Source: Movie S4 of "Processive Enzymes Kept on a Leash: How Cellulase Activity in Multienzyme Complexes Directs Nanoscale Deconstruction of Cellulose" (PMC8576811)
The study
The authors use real-time atomic force microscopy (AFM) to follow single bacterial cellulose fibers (Acetobacter xylinum) exposed to different enzyme systems: the cellulosome, a large complex of enzymes on a scaffold protein; the same complex taken apart; and fungal cellulases that are naturally separate molecules.

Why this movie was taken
It is one of two movies of the separate (dispersed) cellulases of the fungus Trichoderma reesei. No cells are present. One panel shows an AFM height image of a fiber, a twisted bundle of fibrils, adsorbed on flat graphite in liquid. There is no fluorescent marker; false colour reports height, dark blue low and yellow to white high. The top of the colour bar is not fixed (42 nm in the first frame, 30 nm in the last), so read colours against the bar. The clock (h:min:s) runs from 00:00:00 to 02:41:18. Scale bar 200 nm. When enzyme was added relative to the clock is not stated.

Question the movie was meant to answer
Does the fiber's shape or height change in the presence of dispersed cellulases, and if so where, when and how?

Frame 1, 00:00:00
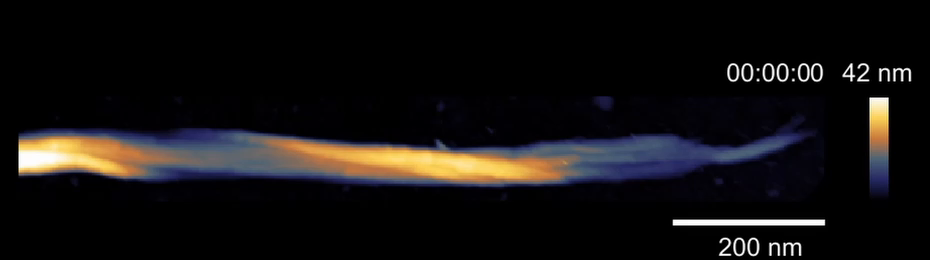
The fiber is still a coherent ribbon of cellulose fibrils, and it is the substrate whose breakdown the experiment will follow. The bacterium spins parallel β-1,4-glucan chains that crystallize by hydrogen bonding and stacking into fibrils, which then bundle and twist. That twist is visible here: two raised stretches about half a micrometre apart, one reaching about 36 nm and the other at least the 42 nm top of the scale, alternate with flatter stretches nearer 15–20 nm, probably where the ribbon turns from edge-on to lying flat on the graphite. Oblique ridges along the raised stretches trace the fibril bundles. At one end the ribbon narrows to a low, slightly frayed tail of few fibrils, so chain ends and exposed surfaces may be most accessible there. At the other, highest end it is cut off by the edge of the scanned field, so what I call the thick end is not a true fiber end.

In other work, T. reesei endoglucanases cut chains internally at less ordered sites, while the cellobiohydrolases Cel7A and Cel6A move processively from reducing and non-reducing ends, respectively, releasing mainly cellobiose. Because these enzymes are separate, each must find its own site, and the movie asks whether their combined action thins, opens or shortens the bundle.

No pits or breaks are evident in the main shaft. Small specks on and beside the fiber, and a short spur on the upper edge of the central raised stretch, could be enzyme, loose material or fibril ends; height alone cannot identify them, or show whether digestion has begun.

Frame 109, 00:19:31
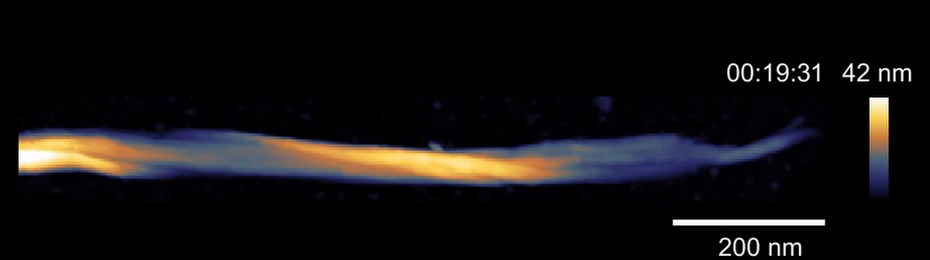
The fiber holds nearly all of its architecture through these first 19.5 minutes. With the height scale fixed at 42 nm, the central crest keeps its height to within 1 nm, the oblique fibril bundles stay in register, and even the thin frayed tail, where few fibrils protect one another, stays about 16 nm high and neither shortens nor splits. The one exception is at the thick end, where the tapering end of the lower bundle creeps back by about 10 nm and lowers by about 4 nm, little by little from scan to scan. That is too consistent to be scan noise and may be the first sign of fibril shortening.

The stability elsewhere rules out fast, bulk loss of cellulose, but not enzyme action. Cellobiohydrolases remove one chain at a time, and a chain is well under 1 nm thick, so early peeling from a bundle tens of nanometres high could go unseen. Enzyme may also not have been added yet, or may still be binding and searching for free chain ends. The low specks on the graphite come and go and look somewhat more numerous by the end; they could be adsorbed protein, but height alone cannot show that. The unchanged crest and tail also suggest that repeated scanning by the tip does little visible damage, a useful baseline for later changes.

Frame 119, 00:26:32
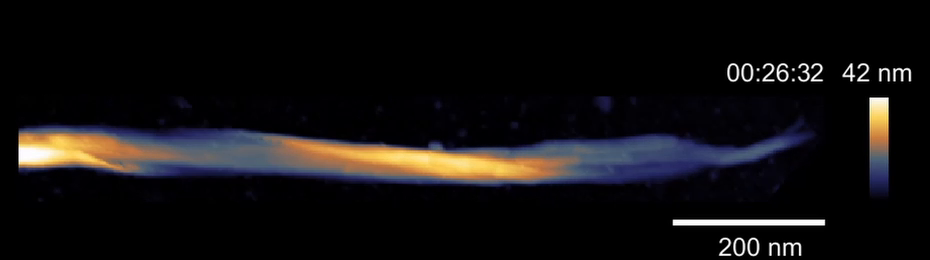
The fiber's change at the thick end now becomes plain, at the tapering lower bundle of the raised twist, where material between and along fibril bundles seems to be loosening or being removed. At the same height scale, the bundle's slow creep has become a retreat of a further 10–15 nm over these seven minutes. The boundary between the two crossing bundles has sharpened into an oblique step, the lower bundle tapers to a thin edge ending beside a small low spot, and a shallow dip a few nanometres deep has appeared on the upper bundle. This whole stretch also sits about 6–8 nm to one side of its earlier path at unchanged width, so it has flexed or the scan has drifted. The central ridge and frayed tail are almost unchanged, so the bundle is not thinning as a whole.

Cellobiohydrolases peeling chains along a fibril would probably leave such lengthwise relief, especially where endoglucanases have opened new ends or twisting has strained the packing. However, fibrils could also have shifted without losing cellulose, as the sideways move hints, or a sharper tip could resolve an existing groove better; the new dip and the steady retreat are harder to explain by sharpness alone. If this is digestion, the defects should deepen or spread along the fibrils.

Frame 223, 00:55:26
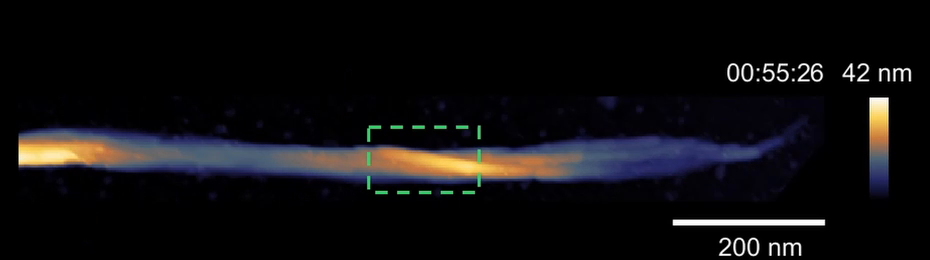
The cellulases are now clearly shortening fibril bundles lengthwise, which supports the digestion reading of the earlier groove. A front along the upper edge of the fiber, marked by the authors' arrow, travels about 200 nm from the flat stretch into the central twist. It advances at about 0.1 nm/s until 42:42, at about 0.3 nm/s to 46:12, then slows and stops after 51:55. Behind it the fiber narrows and its raised ridge drops by up to 9 nm, leaving a shorter crest. At the thick end, the tapering lower bundle retreats the opposite way.

Single Cel7A molecules run at about 3 nm/s for some 40 nm and spend most of their bound time static (PMC8390518), so this slower front probably reflects many runs removing chains layer by layer from a receding edge. Opposite fronts could reflect Cel7A and Cel6A working from different chain ends, or neighbouring fibrils of opposite polarity, but height cannot identify either. A particle on the ridge at 42:42 sits where a small spur has stuck out since the start. Both are gone at 44:27 and do not return, so this was probably a loosened fragment, though an enzyme cluster is possible.

The thin tail is attacked as well. From about 39 minutes an upper layer recedes from its free end, and the outer part falls from about 15–16 to 8 nm while a low strand keeps most of its length.

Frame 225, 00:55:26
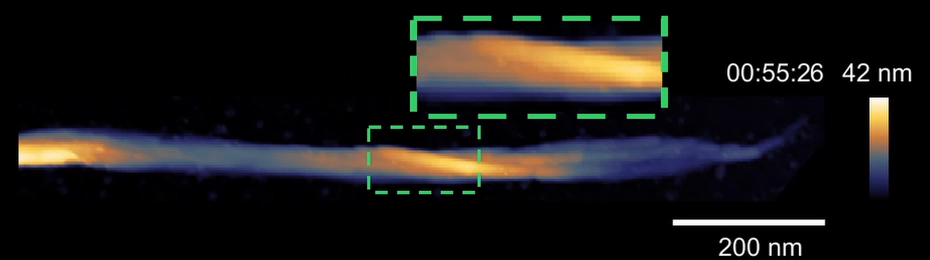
The fiber has not changed, because the clock is stopped at 55:26 while the authors enlarge the central twist, the stretch about 145 nm long that the digestion front has reached. No new cellulose loss can be read from this interval.

The enlargement shows what the cellulases still face there: a continuous crest of fibrils crossing the fiber obliquely from its upper edge toward its lower side, flanked by lower shoulders. No obvious pit or transverse break interrupts the crest. That fits removal along the fibrils from a receding edge better than deep cutting across the bundle, although single-chain endoglucanase cuts would be too small to see, and enlarging the scan adds no resolution.

Fibrils in this crest are probably held by tight crystalline packing, with only the outer ones open to enzyme. If the front keeps advancing, the crest should shorten or narrow from its upper-edge end; if the fibrils instead loosen, it should split or spread.

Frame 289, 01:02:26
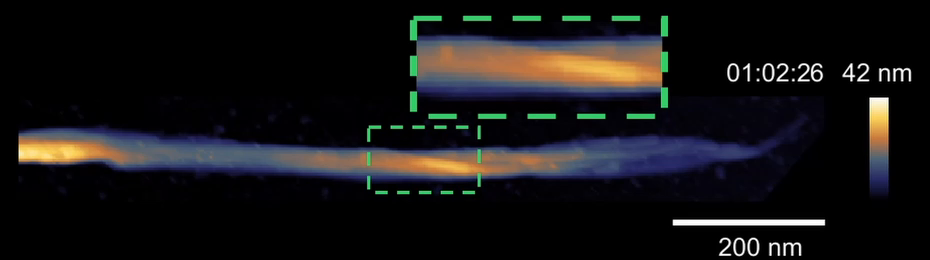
The cellulases keep cutting the central crest back, and now from both ends. Its upper-edge end retreats about 25–30 nm along the fiber, nearly all of it by 01:00:41, at about the 0.1 nm/s seen earlier and as expected if digestion runs lengthwise from a receding edge. Its tail-side end loses more, about 40–50 nm, as the high layer there drops from about 32 to 24 nm. The remaining crest is also about 4 nm lower, while the shoulders beneath still form a continuous fiber. There is no splaying, so the fibrils appear to be removed rather than pushed apart.

At 58:56 the upper-edge end is blunt and ragged, with small raised lumps at and behind it, and by 01:02:26 it is smooth again. Probably neighbouring fibrils recede unevenly, leaving short stubs that are then digested or detach. The lumps could instead be clustered or stalled enzymes, or fragments dragged by the tip; height cannot separate these. At the thick end, the lower side is now cut back to a sharper step, so attack continues there too. The outer tail thins further, from about 8 to 6 nm, and is now only a faint strand.

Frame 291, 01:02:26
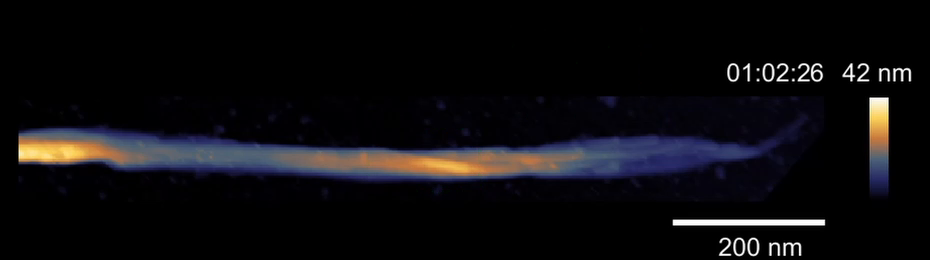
The fiber did not change over this interval: the clock stays at 01:02:26 and only the enlargement has been removed, so no further cellulose loss can be read here.

The whole fiber shows how uneven the attack has been after an hour. The cellulases have cut back the central crest from both sides, the thick end and the upper layer of the tail, yet the flatter stretches still join these regions without a gap, and the tail is still attached, though its outer part is only a faint strand about 6 nm high or less. Separate enzymes could in principle land anywhere, so this pattern suggests that productive attack depends on where chain ends or loosely packed faces are exposed, and that a receding edge probably keeps exposing new ones.

On the tail side of the crest, a lower ridge ends in a small step down to the flat fibrils. That step may be another bundle end open to cellobiohydrolases, or simply where the twist turns down. If it is a digestion front, it should move along the fiber once the clock restarts.

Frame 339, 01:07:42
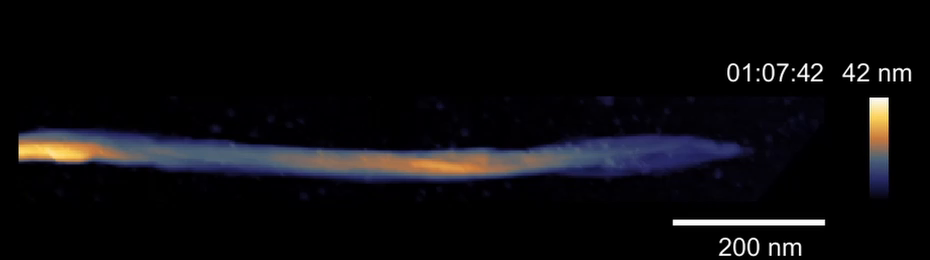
The fiber loses what was left of its thin tail. The roughly 80 nm of faint strand marked by the authors' arrow, already pared from about 16 to 6 nm or less, is present at 01:02:26 and gone as a continuous strand by 01:04:12, leaving small low specks scattered along its former path. That is at least 0.7 nm/s if it was digested from one end, faster than the crest's front so far. So few fibrils remained that a little more chain removal, or a few endoglucanase nicks, was probably enough to break their continuity at many points. Detachment, perhaps helped by the tip, remains possible, and the specks could be cellulose fragments or enzyme. The disappearance is sudden, but it ends more than twenty minutes of gradual paring.

The thicker body then recedes only about 15 nm, leaving a low stub, probably because more fibrils must be removed per nanometre. Meanwhile the central crest drops a few nanometres, mostly in the last interval, and the step at the thick end retreats further. The ridge on the crest's tail side also lowers, but without a clear moving front.

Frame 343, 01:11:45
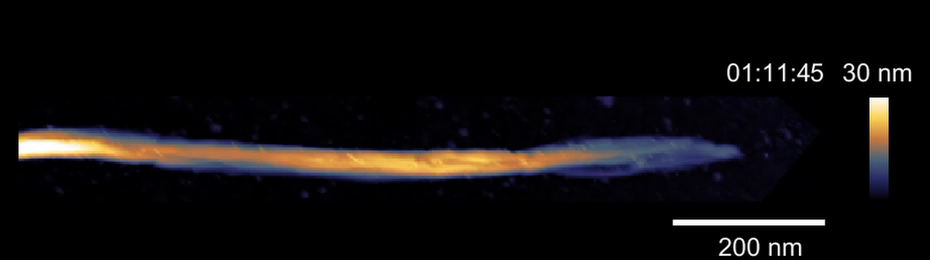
The cellulases take a further layer off the central crest over these four minutes. The scale now tops out at 30 nm instead of 42 nm, so the brighter look is not a gain in height. Read against the bars, the crest falls from about 29–31 to 23–24 nm, while the flat stretch toward the thick end reads within about 1 nm of its earlier height, so the drop is not an effect of the new scale. The highest part of the twist has thus been removed, and the crest is now a long low plateau. The low stub left by the lost tail holds its position to within a few nanometres, so the rapid failure there has not spread into the thicker body.

The surface also looks rougher, as expected if fibrils are being pared unevenly. Short oblique ridges stand out on the crest, including one about 25 nm long and a few nanometres wide. They could be fibril remnants exposed as neighbouring chains are removed, partly lifted strands, or enzymes lined up along a fibril. Beside the crest, the flat fibrils near the tail show a lengthwise low gap along their lower side, perhaps an opening between bundles, and the main bundle above it is narrower. The tighter height scale makes such fine relief easier to see, so the ridges and the gap need to persist or grow to count as digestion.

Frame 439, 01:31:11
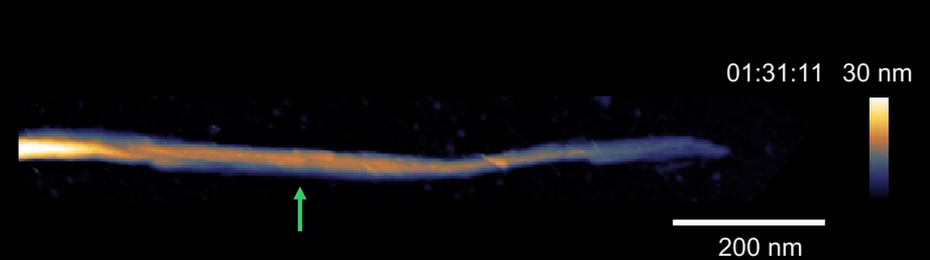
The cellulases now strip the crest from its tail side along a clear front, followed by the authors' arrow, that runs toward the thick end. It moves in bursts: about 50 nm by 01:17:10 (roughly 0.25 nm/s), under 20 nm in the next seven minutes, then about 145 nm by 01:31:11 (roughly 0.35 nm/s). In that last burst a whole stretch of crest about 120 nm long drops by some 2 nm within a single scan, between 01:25:56 and 01:27:41, and again by 01:31:11. Behind the front, at an unchanged 30 nm scale, the fiber is narrower and the crest falls from about 24 to 16–18 nm. In other work on this enzyme system, clusters of three or four endo- and exocellulases remove several chain layers at once in sudden steps (PMC9442579), which would suit these bursts.

This front opposes the earlier one and passes into the stretch where that one stopped, so it is taking a deeper layer. Cel7A and Cel6A working from different chain ends could explain this, although a front's direction need not match enzyme direction. Left behind on its tail side, an upper bundle shrinks from about 75 nm at 01:20:40 to a 30–35 nm oblique remnant.

Near the tail, the strand below the earlier gap breaks up and largely disappears, supporting real bundle opening followed by digestion or detachment. The stub recedes only about 10–15 nm.

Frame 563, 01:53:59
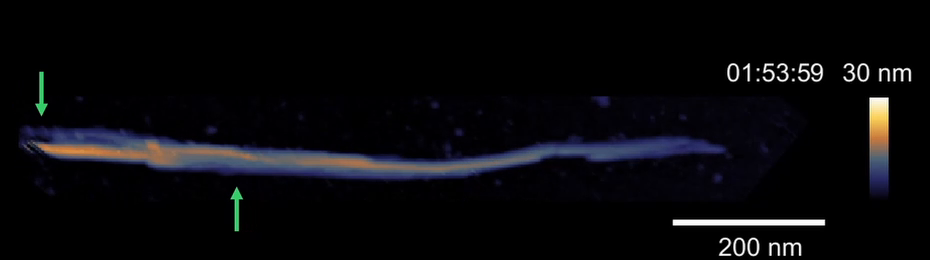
The cellulases now attack the thick end hardest, after digestion elsewhere first slows. The ridge there falls from the 30 nm top of the scale to about 24 nm by 01:45:13 and narrows from its upper side, uncovering a low shoulder. That suggests whole fibril layers are lost while the underlying ones stay. Then the fiber breaks: it still runs out of the scanned field at 01:50:28, 22–25 nm high, but by 01:52:13 the ridge stops short of the field edge in an oblique taper beside the authors' new arrow, and what remains is 18–20 nm high. Losing 25–30 nm of a bundle this thick within one scan suggests that weakened fibrils gave way, at or beyond the edge, rather than that a front digested them steadily; the force of the tip may have helped. Hatching at the taper suggests loose material or unstable tip tracking.

The tail-side front advances about 65 nm farther toward the thick end. It stands still within a few nanometres until 01:41:42, then resumes at about 0.1 nm/s, so the earlier burst did not last; local packing, or waiting for a new opening, probably sets its pace. The oblique remnant is gone by 01:32:56, while the tail stub barely recedes.

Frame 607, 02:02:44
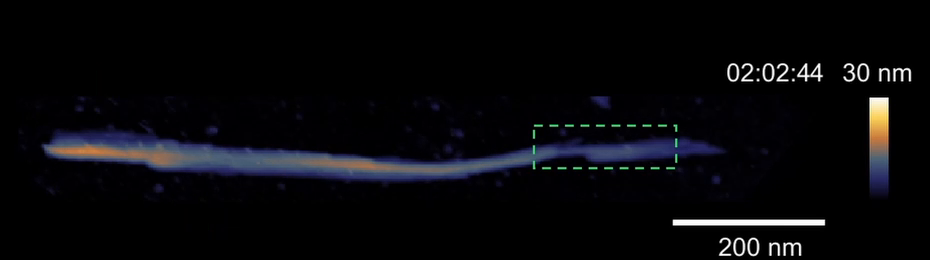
The cellulases finish stripping an exposed layer from the thick-end half, and the flat stretch near the tail now thins. The tail-side front leaps about 90 nm in the single scan interval to 01:55:44, close to 1 nm/s, and by 01:57:29 it has merged with the step at the thick end; the surface behind it falls from about 16 to 12–13 nm. Such a jump fits many layers going at once better than steady peeling. On the low shoulder at the thick end, a faint layer recedes from the arrow-marked end, also quickly, and the shoulder itself loses about 35 nm before stalling. Thin remnants probably go quickly because few chains remain, while the packed layers beneath resist.

A thin strand reappears past the taper at 01:55:44, so the outermost part I described as lost was probably still partly present but loose. It then recedes about 30 nm, leaving a blunter end by 02:02:44, by digestion or detachment.

In the boxed stretch, the fibrils nearest the crest drop from about 11.5 to 8.5 nm without shortening, while those farther toward the tail lose only 1–2 nm, and a short spur shows at the junction. Outer layers are probably being pared most at that junction; continued thinning there could break the stretch.

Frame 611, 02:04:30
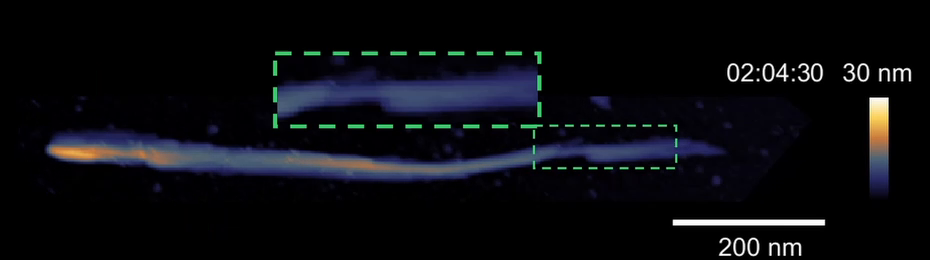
The cellulases make little visible difference in these 106 seconds, but the enlargement shows how the next vulnerable stretch is built. The fibrils leading from the crest seem to run along the upper side and end near the short spur, where they are 8–9 nm high, while a separate low bundle begins with a blunt step on the lower side, about 10 nm high, and thins to 6–7 nm toward the tail. The two still overlap without a gap, so this junction is probably where bundle ends meet, exposing chain ends and loosely packed faces. If so, the step and spur should recede and the junction narrow; uniform paring would instead lower the whole stretch.

At the thick end, the tip becomes rounder and recedes only about 5 nm, too little to call digestion. Its ridge reads a few nanometres higher. Cellulases cannot add cellulose, so the freed end has perhaps lifted or relaxed, or the tip is tracking it better. The crest and low shoulder are essentially unchanged.

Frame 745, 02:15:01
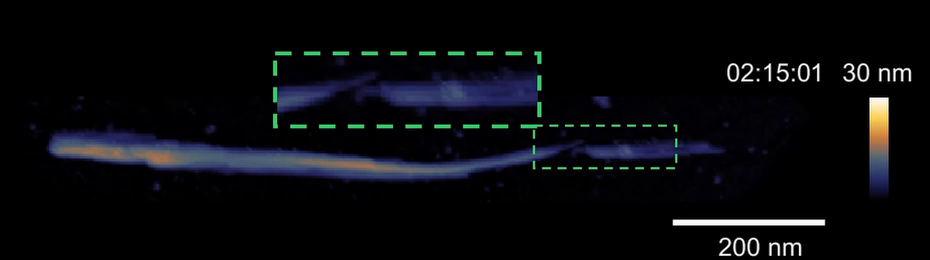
The cellulases have cut the flat stretch nearly or completely through at its junction, dividing the fiber into a long crest-side body and a short tail-side segment. The overlapping fibrils thin first, a notch opens on their lower side by 02:08:00, and by 02:15:01 little or no raised bridge remains. The blunt step hardly moves, so the predicted recession was wrong: the weak link failed, rather than a front advancing through thick bundle. Probably endoglucanases nicked the few remaining fibrils and cellobiohydrolases removed chains from the new ends. Detachment, perhaps helped by the tip, could have finished the break.

A thin oblique strand, formerly the spur, now projects from the crest-side fibrils, and a low tongue fades from the opposite segment, which also drops by about 2 nm. Both fragments now offer fresh ends. A raised spot on the tail-side segment comes and goes, perhaps enzyme or loose cellulose.

The thick-end ridge loses several nanometres, mostly after 02:11:30. That reverses its earlier apparent rise, so settling is possible as well as digestion. The central crest is almost unchanged.

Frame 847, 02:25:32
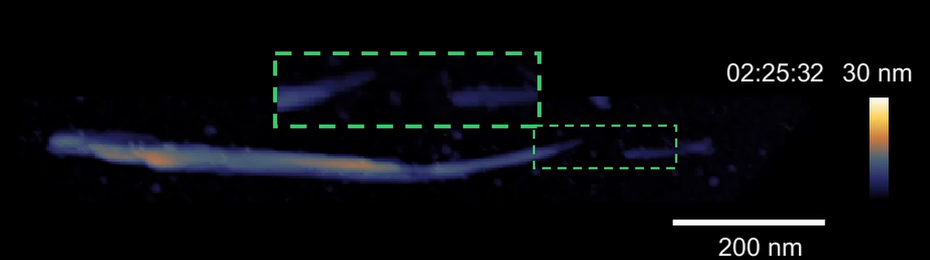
The cellulases now consume the isolated tail-side segment mainly from its newly broken end. Its blunt step recedes about 35 nm by 02:16:46, roughly 0.3 nm/s, then only about 15 nm more by 02:18:31 before stalling. My rejection of a receding step was therefore premature: the break came first. The retreating end swells into a lump a few nanometres higher, probably loosened fibrils folding up or enzymes crowding there. By 02:20:16 most of the lump and the adjoining upper layer are gone, leaving a strand about half as wide, so digestion or detachment of a whole bundle seems likely. The outer tip then loses about 10–15 nm.

The crest-side oblique strand barely shortens, so a fresh end alone does not guarantee fast attack; chain polarity or packing may matter.

At the thick end, the upper ridge recedes about 50 nm inward, exposing a lower layer and favouring cellulose loss over mere settling. The central crest's high part also shortens about 50–60 nm from its tail side, mostly by 02:18:31. Just beyond it the fibrils are then cut down from about 13.5 to 8 nm, leaving a low saddle between the crest and a short raised island on the arm. This is the lowest point in the thick part of the body, so it may be the next weak link.

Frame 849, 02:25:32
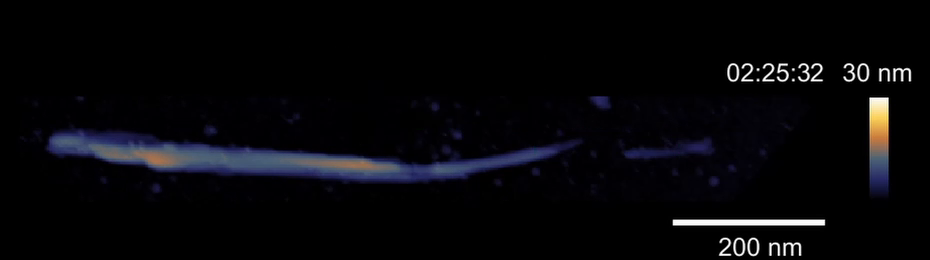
The fiber has not changed: the clock stays at 02:25:32 and only the enlargement has been removed, so no further cellulose loss can be read here.

The whole fiber shows what the cellulases have left. A body about 700 nm long persists without a break, but its two highest points, the step near the thick end and the central crest, now stand only about 15–17 nm high, and the outer thick end only 10–13 nm, against about 36 nm and at least 42 nm for the raised stretches at the start. The body has thus lost much of its height while staying continuous, which fits outer layers being removed along the fibrils while tightly packed inner ones resist. Its weakest point apart from the thin arm is the saddle beside the crest, about 8 nm high. Only the thin stretch near the tail has been severed, leaving a tail-side segment about 115 nm long across a gap of about 55 nm.

That segment has few fibrils and two exposed ends, so it will probably disappear before the body is cut through. If it instead persists, packing or chain polarity probably matters more than the number of ends.

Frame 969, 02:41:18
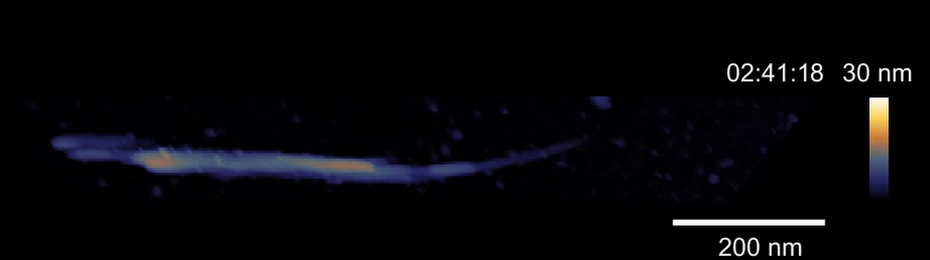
The cellulases finish off the isolated tail-side segment, as predicted: it thins and fragments from 02:27:17, leaves only scattered bits by 02:32:32, and is gone by 02:36:03. With so few fibrils, cuts or chain removal at many points probably broke its continuity, although pieces may also have detached.

The crest-side arm loses an upper layer, mostly between 02:30:47 and 02:36:03. A blunt step now sits roughly 135–140 nm back from its tip, yet a thin underlying strand, about 3–5 nm high, keeps its length. My earlier view that this arm resisted attack was too narrow: it was losing layers, not length.

At the thick end, the upper ridge recedes only about 10–15 nm by 02:36:03, then some 40–50 nm more, uncovering two low bundles separated by a groove. The central crest keeps its 15 nm height, but its tail-side end recedes about 30 nm toward the thick end. The saddle beyond it deepens by less than 1 nm and does not break. Dispersed cellulases have thus thinned, opened and shortened the fiber unevenly, but a continuous remnant of about 700 nm remains, its last stretch only a thin strand; its surviving fibrils are probably the most tightly packed.

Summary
A bacterial cellulose fiber is a twisted bundle of crystalline fibrils. Separate cellulases must find exposed chains; in other work, endoglucanases make internal cuts and cellobiohydrolases peel chains processively. The fiber nearly held its form until about 00:19:31, with only a slow creep of one bundle at the thick end, which showed clear grooves and retreat by 00:26:32. By 00:55:26 a front had shortened an upper layer by about 200 nm toward the central crest, and the crest was then cut from both sides. The thin tail was pared from about 16 to 6 nm from roughly 39 minutes on, and its last strand vanished between 01:02:26 and 01:04:12. From 01:13:39 a front ran in bursts from the tail side toward the thick end, and by about 01:57:29 had merged with the step there. The thick end, which had run out of the field, lost height from 01:34:42 and then broke between 01:50:28 and 01:52:13. The flat stretch thinned and was cut nearly or completely through by 02:15:01; the isolated segment was gone by 02:36:03. At 02:41:18 a continuous remnant of about 700 nm remains, at most about 15–16 nm high. Probably, exposed outer layers were removed while tightly packed inner fibrils resisted.

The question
Yes: both shape and height change. Raised stretches fall from about 36 nm and at least 42 nm to about 15–16 nm or less, allowing for the bar's change from 42 to 30 nm at 01:11:45 (compare 00:00:00 and 02:41:18), and the apparent volume in the field falls by roughly 85%. Loss begins locally at the thick end, travels lengthwise along the crest (00:55:26, 01:31:11), and thins slender stretches until they fragment (01:04:12, 02:15:01, 02:36:03). The movie answers where, when and how clearly at the fiber level, but only partly at the enzyme level. Enzyme addition is not timed, no enzyme-free control is shown, and height cannot distinguish digestion from detachment or tip damage. The early stability argues against scanning alone, and in later work with bacterial cellulose on graphite, scanning without enzyme removed no material at the forces used (PMC13010264). In the companion movie of the same enzymes, a thinner fiber likewise thins along its length.

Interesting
First, fronts move in opposite directions and in bursts, from a standstill of about ten minutes to nearly 1 nm/s. Direction could reflect chain polarity, with Cel7A and Cel6A working from different ends. The bursts resemble steps of about 40 nm at 1.2 nm/s, made by transient endo–exo enzyme clusters that strip several chain layers at once in later work on this system (PMC9442579). I am confident of the motion, but not of its cause. Imaging each enzyme alone on polarity-marked fibers would test it.

Second, thin stretches are pared gradually for tens of minutes, then lose their last few nanometres within one or two scans. The tail went from 16 to 6 nm before it vanished; the junction near the tail thinned to about 8 nm, then fell to about 4 nm in one scan. Once few chains remain, a few more runs or endoglucanase nicks may suffice; tip-assisted breakage is a serious alternative, especially for the thick end. My confidence in this explanation is moderate. Omitting endoglucanase, and varying tip force and scan interval, would separate them.

Third, upper layers recede while underlying strands keep their length, as on the tail and the crest-side arm, and a low continuous body survives. In later work, layer-by-layer ablation by fungal cellulases exposed a stiffer, more resistant fibril core (PMC13010264), which would explain this; shielding of the face against graphite could also protect it. I am fairly sure of the pattern, less of its cause. Fresh enzyme, other substrates or suspended fibers would help distinguish resistance, shielding and enzyme exhaustion.

